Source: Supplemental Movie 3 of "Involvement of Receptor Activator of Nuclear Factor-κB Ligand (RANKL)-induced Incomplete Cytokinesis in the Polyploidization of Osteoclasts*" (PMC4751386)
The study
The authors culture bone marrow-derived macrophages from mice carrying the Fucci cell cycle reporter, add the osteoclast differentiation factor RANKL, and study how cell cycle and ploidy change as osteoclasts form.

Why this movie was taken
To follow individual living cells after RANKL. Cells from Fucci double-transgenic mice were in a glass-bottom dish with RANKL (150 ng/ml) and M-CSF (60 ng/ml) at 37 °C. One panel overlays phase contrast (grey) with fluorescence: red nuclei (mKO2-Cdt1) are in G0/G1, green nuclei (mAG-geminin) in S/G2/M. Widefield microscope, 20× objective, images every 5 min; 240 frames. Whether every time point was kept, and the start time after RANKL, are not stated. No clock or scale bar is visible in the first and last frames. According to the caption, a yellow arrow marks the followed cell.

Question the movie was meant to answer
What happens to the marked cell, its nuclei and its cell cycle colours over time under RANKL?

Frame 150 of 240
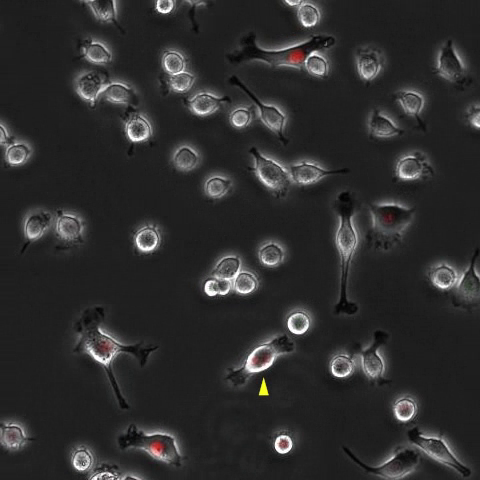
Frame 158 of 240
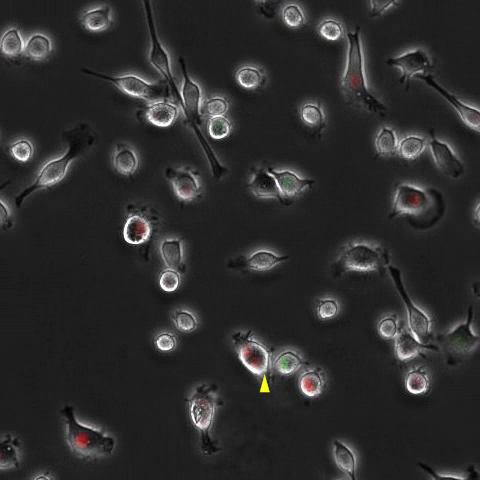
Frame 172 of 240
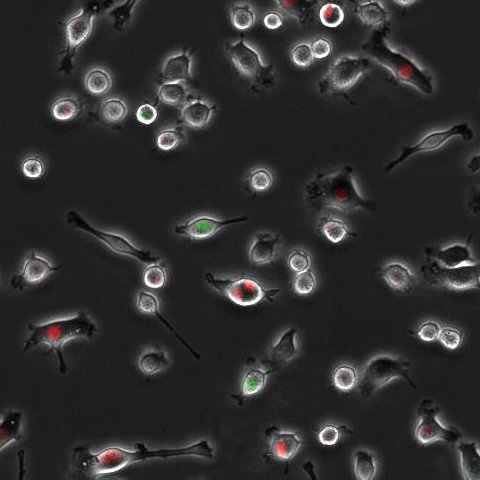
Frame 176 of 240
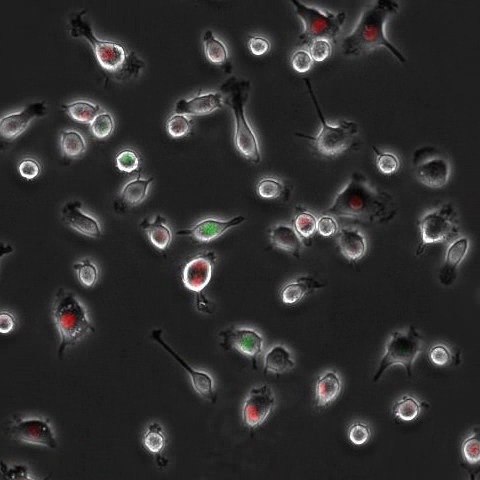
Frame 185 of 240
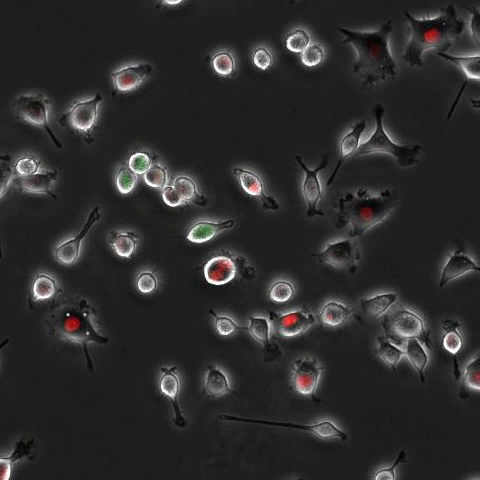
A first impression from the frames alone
Fusion founders may be recognisable long before fusion as flat cells held in Cdt1-positive G0/G1. Seen: a dark, spread cell with one Cdt1-positive nucleus stays in the right-hand region through frames 144-185 and appears to be the cell that first becomes multinucleated near 188-189. A similar cell at lower left keeps one strong Cdt1 nucleus from about 171 to 205, then shows a second, dimmer nucleus by 212. Both seem to receive smaller, weaker-Cdt1 partners. Inference: a long G0/G1 with spreading may mark a receiver state, distinct from the small donor cells. This is more specific than saying that G0/G1 cells fuse. Identity over the whole interval rests on position and appearance in a crowded field.

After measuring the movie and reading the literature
Flat resting cells that start osteoclast fusion
Two of four single-nucleus cells that stayed spread and marked as resting (G0/G1) went on to start a multinucleated osteoclast, but one was absorbed by another osteoclast and one was never seen to fuse, so the look alone does not identify a fusion starter.

The deciding test was not run: nobody has counted how often spread, long-red cells start a fusion compared with compact red cells. What follows rests on a few hand-followed cells in one movie.

Osteoclasts form when precursors stop dividing and fuse. The first reader proposed that the starter of a syncytium can be recognised hours earlier as a flat cell held in G0/G1. Both described cells are real (2 of 2). Cell A keeps one red nucleus from frame 123 until it fuses at 186-187 and has three nuclei by 189. Cell B keeps one from 144 to 208 and shows a second at 209. Each was therefore red for at least 64 frames, about eight hours if the figure clocks are matched correctly.

The field is stitched, and red is about two to three times brighter left of x=331-332. On the same side, A reads 64-66 against 3-5 in its first partner, and B 162-171 against 3-8. The contrast between starter and first partner survives in 2 of 2 pairs.

Several results go against a special receiver state. Of four spread, long-red mononucleate cells, two founded, D joined A's existing syncytium, and C was not seen to fuse from frame 123 to 212, although it read brighter than A on the same side. The arrowed binucleate cell, one of three starters followed back, was phase-bright rather than flat. B was elongated with a bright rim for part of its track, and A's early red was faint. So the look is not sufficient for founding and is not special to receivers. A raised chance remains untested.

Ordinary maturation is the most economical reading: cells leave the cycle, build up reporter, spread and become able to fuse. It is an inference, because no maturity marker was imaged. The source paper reports that 132 of 145 fusions are between red or double-negative cells, and its Fig. 3B appears to show B's fusion. The nearest paper opened, the review PMC7554939, already describes founder and follower cells; PMC4048669 describes unequal partners. What remains new is small: backward timing for two founders and two lookalikes that did not found. Figures 3 and 5 and the supplement were viewed; Figures 4 and 6E were not. A fair test would follow every red cell, fused or not, on unstitched data with the red channel corrected.

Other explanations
1. A distinct receiver (founder) state marked by spreading and long G0/G1. For: A and B, 2 of 2 with small weakly red first partners. Against: D and C, 2 of 4 lookalikes did not found; M, 1 of 3 starters, was not flat. Not excluded as a raised chance. About 0.12.

2. Selection and naming: the larger, brighter, easily followed cell is called founder after the event. For: the cells were hand-picked from their outcome, and the small partners were not tracked far back. Against: the red difference before contact is seen in 2 of 2 pairs on the same side of the seam. About 0.2 as the main cause.

3. Stitching artefact makes the red contrast. Shown for A's jump, C's drop and D's dimness. Does not explain A-P1 or B-P3 compared on one side. As sole cause below 0.03.

4. Wrong cell followed. Frame-by-frame crops are continuous for A from 123 and B from 144. C is less secure at its exits from the top edge. Below 0.05 for A and B.

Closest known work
PMC7554939 (review, passages opened), nearest: a small subset of founder cells (about 2.4%) fuses with the majority of follower cells; cell-cycle-arrested mononucleates fuse. Same idea; there the founder is recognised by its fusing, not by earlier spreading or Fucci colour.

PMC4751386 (source, passages opened): same cells; red mononucleates fuse, and Fig. 3B appears to show B. No backward timing or founder-partner comparison in the parts read.

PMC4048669 (passages opened): partners differ in maturity; large flat cells were often CD47-negative, compact cells positive. Similar asymmetry; stained cultures, no cell cycle reporter.

PMC6221100 and PMC5000689 (search openings only, not opened): partner selection in time-lapse; G0/G1 arrest promotes osteoclast formation.

Left as new: backward timing of at least 64 frames for 2 founders, with 2 lookalikes that did not found.

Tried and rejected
Automatic linking broke tracks; replaced by hand waypoints snapped to red peaks. Automatic area failed where cells touch, so no spread-area number is claimed. No duplicated frames. Raw red comparison across the field was rejected after the seam was found. A fusion at 122-123, suggested by sudden brightening beside A, was rejected: C crosses the seam there. The first version of this report placed all P1 readings right of the seam; its readings at 179-183 are left of it, now corrected. It also gave A's late red as 55-66; the readings at frames 160-186 away from the seam crossing run from 38 to 71. Backward tracks for the small partners, founders in Movie 4 and the unfused-cell census were not done. The last literature search did not run.

